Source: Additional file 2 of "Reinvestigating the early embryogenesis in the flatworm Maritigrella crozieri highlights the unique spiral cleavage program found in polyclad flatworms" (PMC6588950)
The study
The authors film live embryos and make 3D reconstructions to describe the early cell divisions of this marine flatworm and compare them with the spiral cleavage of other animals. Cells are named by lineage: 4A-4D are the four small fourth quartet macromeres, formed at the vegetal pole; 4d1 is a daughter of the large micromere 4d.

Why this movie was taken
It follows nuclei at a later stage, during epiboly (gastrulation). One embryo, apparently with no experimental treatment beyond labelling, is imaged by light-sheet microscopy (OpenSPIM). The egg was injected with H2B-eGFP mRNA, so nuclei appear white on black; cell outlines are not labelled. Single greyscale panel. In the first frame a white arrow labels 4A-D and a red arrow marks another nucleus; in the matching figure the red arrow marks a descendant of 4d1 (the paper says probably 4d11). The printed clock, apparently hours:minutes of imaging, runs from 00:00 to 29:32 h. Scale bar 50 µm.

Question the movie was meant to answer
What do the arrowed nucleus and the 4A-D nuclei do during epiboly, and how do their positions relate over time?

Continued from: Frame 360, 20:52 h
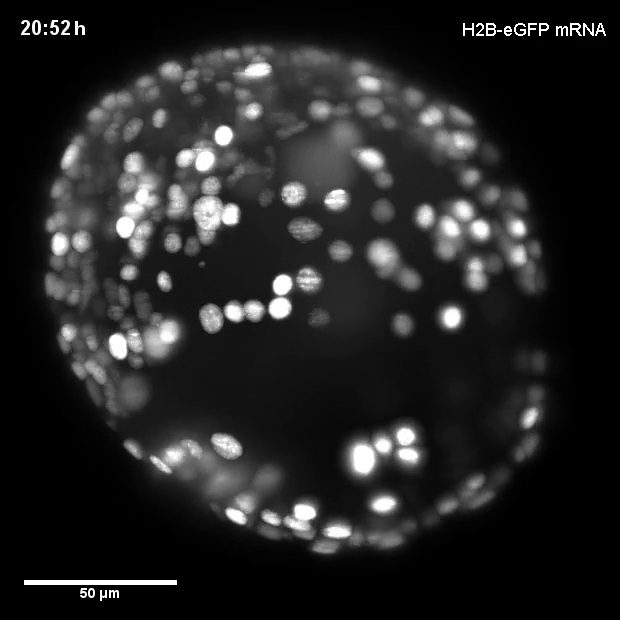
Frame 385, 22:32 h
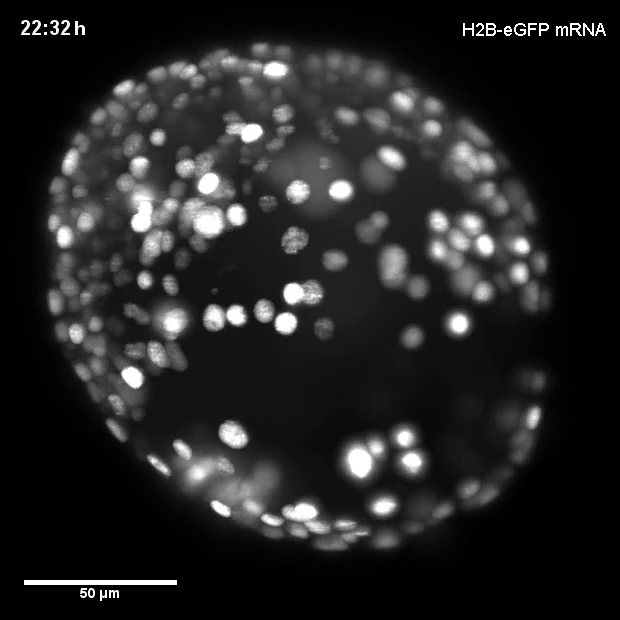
The layers of the embryo still slide past each other, but the pattern over the yolk partly reverses. The upper large yolk-cell nucleus shifts about 7 µm vegetally while the two bright small-cell nuclei above it move only 1-3 µm, and a second, blurred nucleus glides about 17 µm around its side. Deep yolk cells are therefore probably being displaced too, not just overridden. On the vegetal flank, a bright nucleus steadily travels about 11 µm vegetally and comes to overlie a stationary, blurred one, while a flat rim nucleus nearer the pole drifts about 5 µm back.

In the central chain, one cell leaves its neighbour and a bright cell comes to overlap a textured one, so contacts still change. The large textured nucleus loses its dark central spot, possibly a nucleolus, and brightens by 22:16; overlap with a bright cell would look similar.

Among 4A-4D, the smallest nucleus moves closer to the former solitary cell, approaching a two-plus-two arrangement without division. The probable 4d1 descendant stays at the rim about 34 µm away, undivided. The former edge nucleus hardly moves; it is now rounded and about 10 µm inside the flat surface nuclei.

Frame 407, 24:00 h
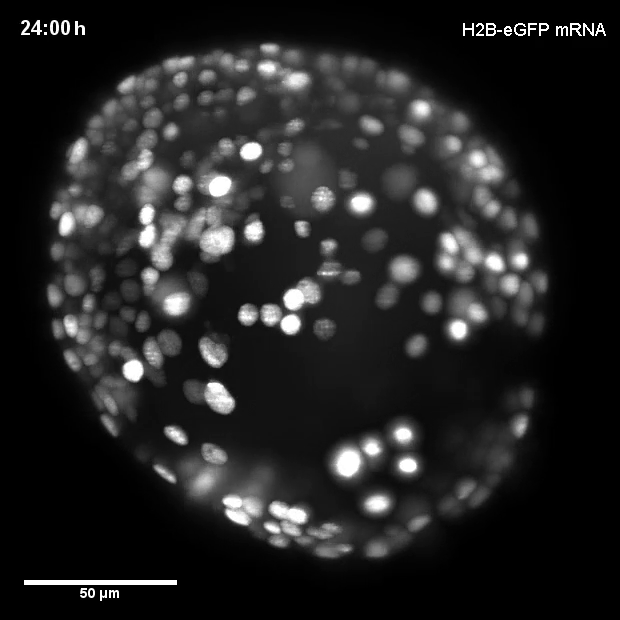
A small cell lying over the yolk completes a clear mitosis, so these cells still proliferate while rearranging. Its textured nucleus breaks into chromosome-like clumps by 22:44, gathers into a compact, irregular bar by 23:32, probably a metaphase plate, parts at 23:36, and by 23:40 gives two compact bodies. These end as small nuclei about 10-11 µm apart. Chromosomes therefore stay condensed for about 50-60 minutes before separating.

Small cells again outrun the yolk cells: the two bright nuclei over the upper large nucleus advance about 8 µm while it shifts slightly the other way. A nearby bright nucleus travels about 18 µm vegetally, leaving a blurred one behind. The chain's animal-side cell leaves and moves about 11 µm vegetally as the bright inner nucleus retreats about 13 µm toward it, so deeper cells move in opposing streams.

4A-4D spread slightly, undivided, and the smallest brightens, probably by refocusing. The probable 4d1 descendant stays at the rim, about 34 µm away; the former edge nucleus stays well inside the flat surface nuclei.

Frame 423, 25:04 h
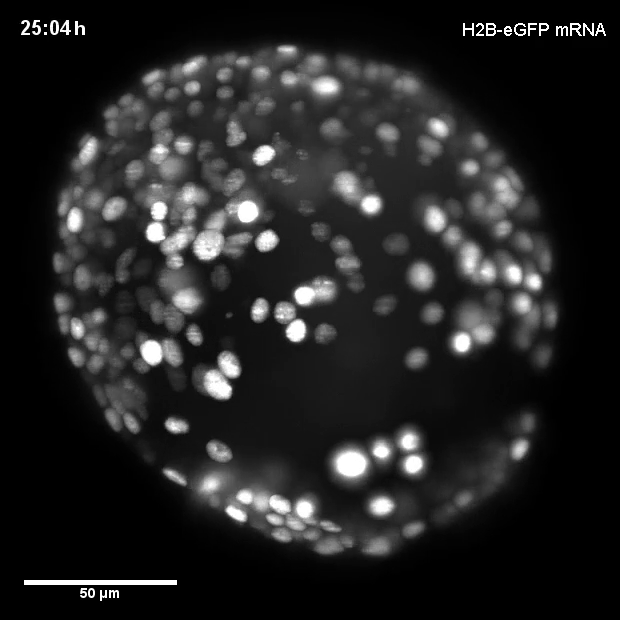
The two daughters of the recent mitosis leave division behind: their compact chromatin dims as the nuclei swell slightly, consistent with decondensation, and they move from about 10 to 8 µm apart.

At the vegetal pole, the smallest 4A-4D nucleus shifts toward the far pair, whose members also close from about 10 to 8 µm. The cells return to three plus one without dividing. The probable 4d1 descendant becomes rounder and much brighter from about 24:32, moving roughly 3 µm inward from the flat rim nuclei. Refocusing or early chromatin condensation could explain this; it remains about 33 µm from 4A-4D, undivided.

On the vegetal flank, the bright inner nucleus and the former chain cell complete their approach, from about 15 to 8 µm, and touch. Elsewhere, a bright nucleus travels about 12 µm past the large textured one, which moves about 3 µm the opposite way. Far-flank nuclei advance about 7-8 µm vegetally while those on the opposite flank also move 2-3 µm vegetally, so the sheet is weakly converging again rather than simply turning.

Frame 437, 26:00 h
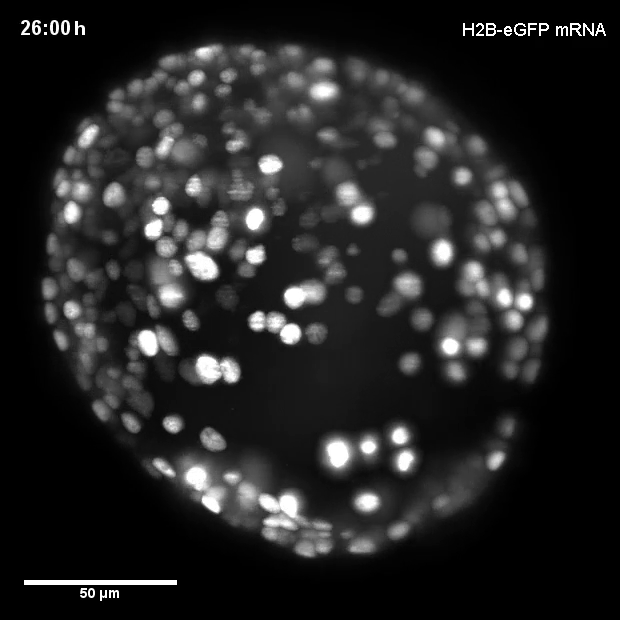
Rotation now carries the vegetal cells too. The 4A-4D centre, the probable 4d1 descendant and the former edge nucleus all move about 3-5 µm in the same clockwise sense as the rim on both flanks, while far-flank nuclei near the rim gain up to 7-9 µm. Much of this is probably whole-embryo turning, so only the excess could be epiboly. The probable 4d1 descendant remains undivided, about 34 µm from 4A-4D. With no metaphase plate or daughters since it brightened at 24:32, refocusing now looks likelier than condensation.

Local rearrangement continues within the turning embryo. The bright inner nucleus and its new neighbour stay in contact but pivot about 60° around each other, mostly after 25:32. The recent mitotic daughters close from about 8 to 6 µm, compacting their row. On the far flank, a bright nucleus slides about 11 µm vegetally, leaving a broad, dim nucleus behind, perhaps that of a deeper yolk cell. The large textured nucleus elongates by 25:52, through deformation or overlap.

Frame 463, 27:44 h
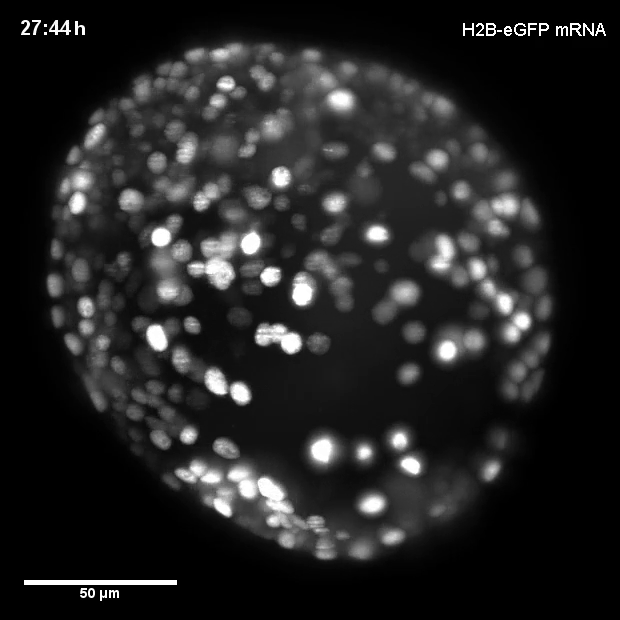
The ectodermal sheet again moves vegetally on both flanks, which rotation alone cannot explain. Flat nuclei near the pole gain about 5-6 µm on one flank, while most on the other gain about 4-6 µm. The former edge nucleus barely moves, 17-18 µm from 4A-4D and still inside the surface layer.

The 4A-4D cells spread without dividing: the largest nucleus shifts about 5 µm away, widening its gap to the smallest from about 10 to 14 µm. The probable 4d1 descendant apparently moves about 8 µm inward from the flat rim nuclei, mostly after 27:28, and elongates. It stays about 36 µm from 4A-4D, though crowding makes its tracking less secure.

Cells over the yolk keep changing neighbours. Two bright nuclei split from about 8 to 17 µm apart, one advancing while the other moves sideways; another bright nucleus pivots around its textured partner after 27:08. The recent mitotic daughters now touch. The large textured nucleus looks rounder, so its elongation was temporary deformation or overlap.

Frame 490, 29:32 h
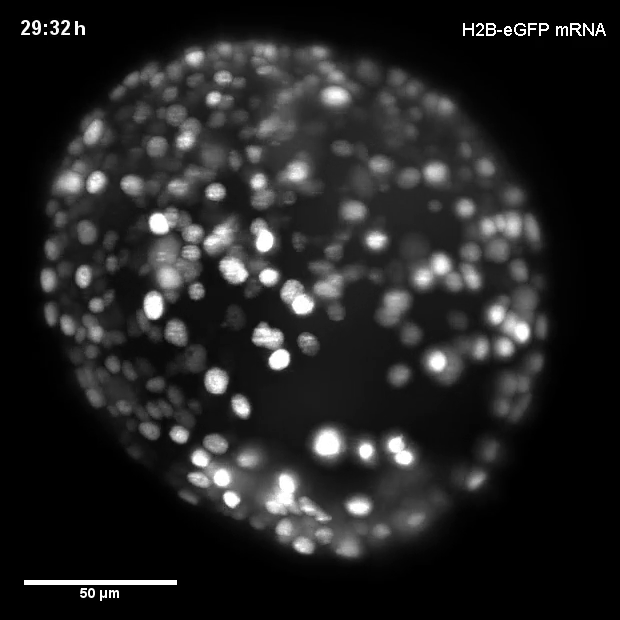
The 4A-4D cells tighten again while much of the embryo turns around them: the far pair close from about 9 to 5 µm, making a two-plus-one-plus-one arrangement, yet their centre moves only about 2 µm. Nuclei near the pole shift about 4-6 µm clockwise on one flank and back by 3-5 µm on the other, so rotation with shear has returned. The former edge nucleus slides sideways, about 19 µm from 4A-4D and still inside the surface layer.

Against that drift, the probable 4d1 descendant moves about 5-6 µm toward 4A-4D, mostly after 28:56, leaving them about 30 µm apart. Crowding makes its identity insecure.

Over the yolk, a bright cell pivots about 7 µm around the recent mitotic daughters, and the bright inner nucleus and its partner part from about 9 to 12 µm.

Across the movie, 4A-4D remain four undivided nuclei near the vegetal pole but come to lie roughly 20 µm deeper beneath the outline, whereas the 4d1 descendant approaches early, then withdraws to the rim without visible division.

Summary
In this *Maritigrella* embryo, an ectodermal sheet of small cells spreads from the animal side over large yolky cells. At 00:00 the visible nuclei crowd one side. Counting faint nuclei, the longest stretch of outline without surface cells falls from well over 100 µm to about 100 µm at 08:56, 50 µm at 10:24 and 20 µm by 16:32; a small gap on the far flank closes only near the end. Spreading is uneven. Both flanks converge on the vegetal pole through most of 01:00-11:56 and again before 18:44, around 25:00 and before 27:44, with whole-embryo turning between, so not every shift is epiboly. Small cells slide over the yolk cells and exchange neighbours. They also divide repeatedly (separations near 04:24, 05:52, 14:36, 17:56 and 23:36); in the clearest case chromosomes stay condensed for 50-60 minutes.

The macromeres 4A-4D begin as a fused bright cluster at the surface and loosen into four nuclei that keep regrouping. Roughly between 09:00 and 15:30 flat nuclei come to line the outline beyond them, and they end roughly 20 µm deeper than they began. The sheet is therefore probably enclosing them, although tilt could contribute and complete closure in 3D is not shown.

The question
The movie answers this partly. The 4A-4D nuclei stay together near the vegetal pole, rearrange and shift inward, with no visible division (four are countable at 18:44, 22:32 and 29:32). The 4d1 descendant approaches from about 23 to 13 µm by 01:00 and stays nearby until about 07:00. It then withdraws to about 22 µm at 08:56 and 31-33 µm by 14:24, where the returning arrow (14:04) supports its identity. It probably reaches the vegetal rim near 19:20-19:45 and remains about 30-36 µm away, also without visible division. After 19:12 its tracking is insecure. Projected distances hide depth, and without membranes active migration cannot be separated from being carried. Its fate is not shown.

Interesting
1. 4A-4D show no division while small cells nearby divide. This fits earlier reports that they stay undivided until the ectoderm is established (PMC2876153) and that polyclad 4A-4D stop dividing and are resorbed (PMC3379954). I am confident about the absence of visible division; whether and when they arrest or die is not shown. EdU labelling, mitotic and cell-death markers, and longer lineage tracing would test it.

2. A cell at the vegetal edge leaves the surface row. Its nucleus is flat and on the outline until about 13:20, then rounds and ends about 10-13 µm inside a row of flat nuclei. It could be ingressing, overgrown by the sheet, or simply seen face-on after tilt. The change is well supported, the cause is a guess. 3D tracking with a membrane label would decide.

3. Small cells over the yolk may migrate independently. They outrun the yolk nuclei, pivot around neighbours and move in opposing streams, which could reflect a motile inner population, perhaps mesodermal. Relative movement is well supported, but cell identity and active motility are guesses. Membrane labelling with 3D tracking, photoconversion and actomyosin inhibition would separate crawling from passive shear.

4. The large, presumed 4a-4c nuclei lose prominence. They are very bright at 00:00, softer by 08:56, and not clearly recognisable at 29:32. In this species 4a-4c appear not to divide but to coalesce into the yolk (PMC2876153), which would fit, but label loss or movement in depth could look the same, so confidence is low. Full z-stacks, DNA staining and cell-death assays would distinguish them.

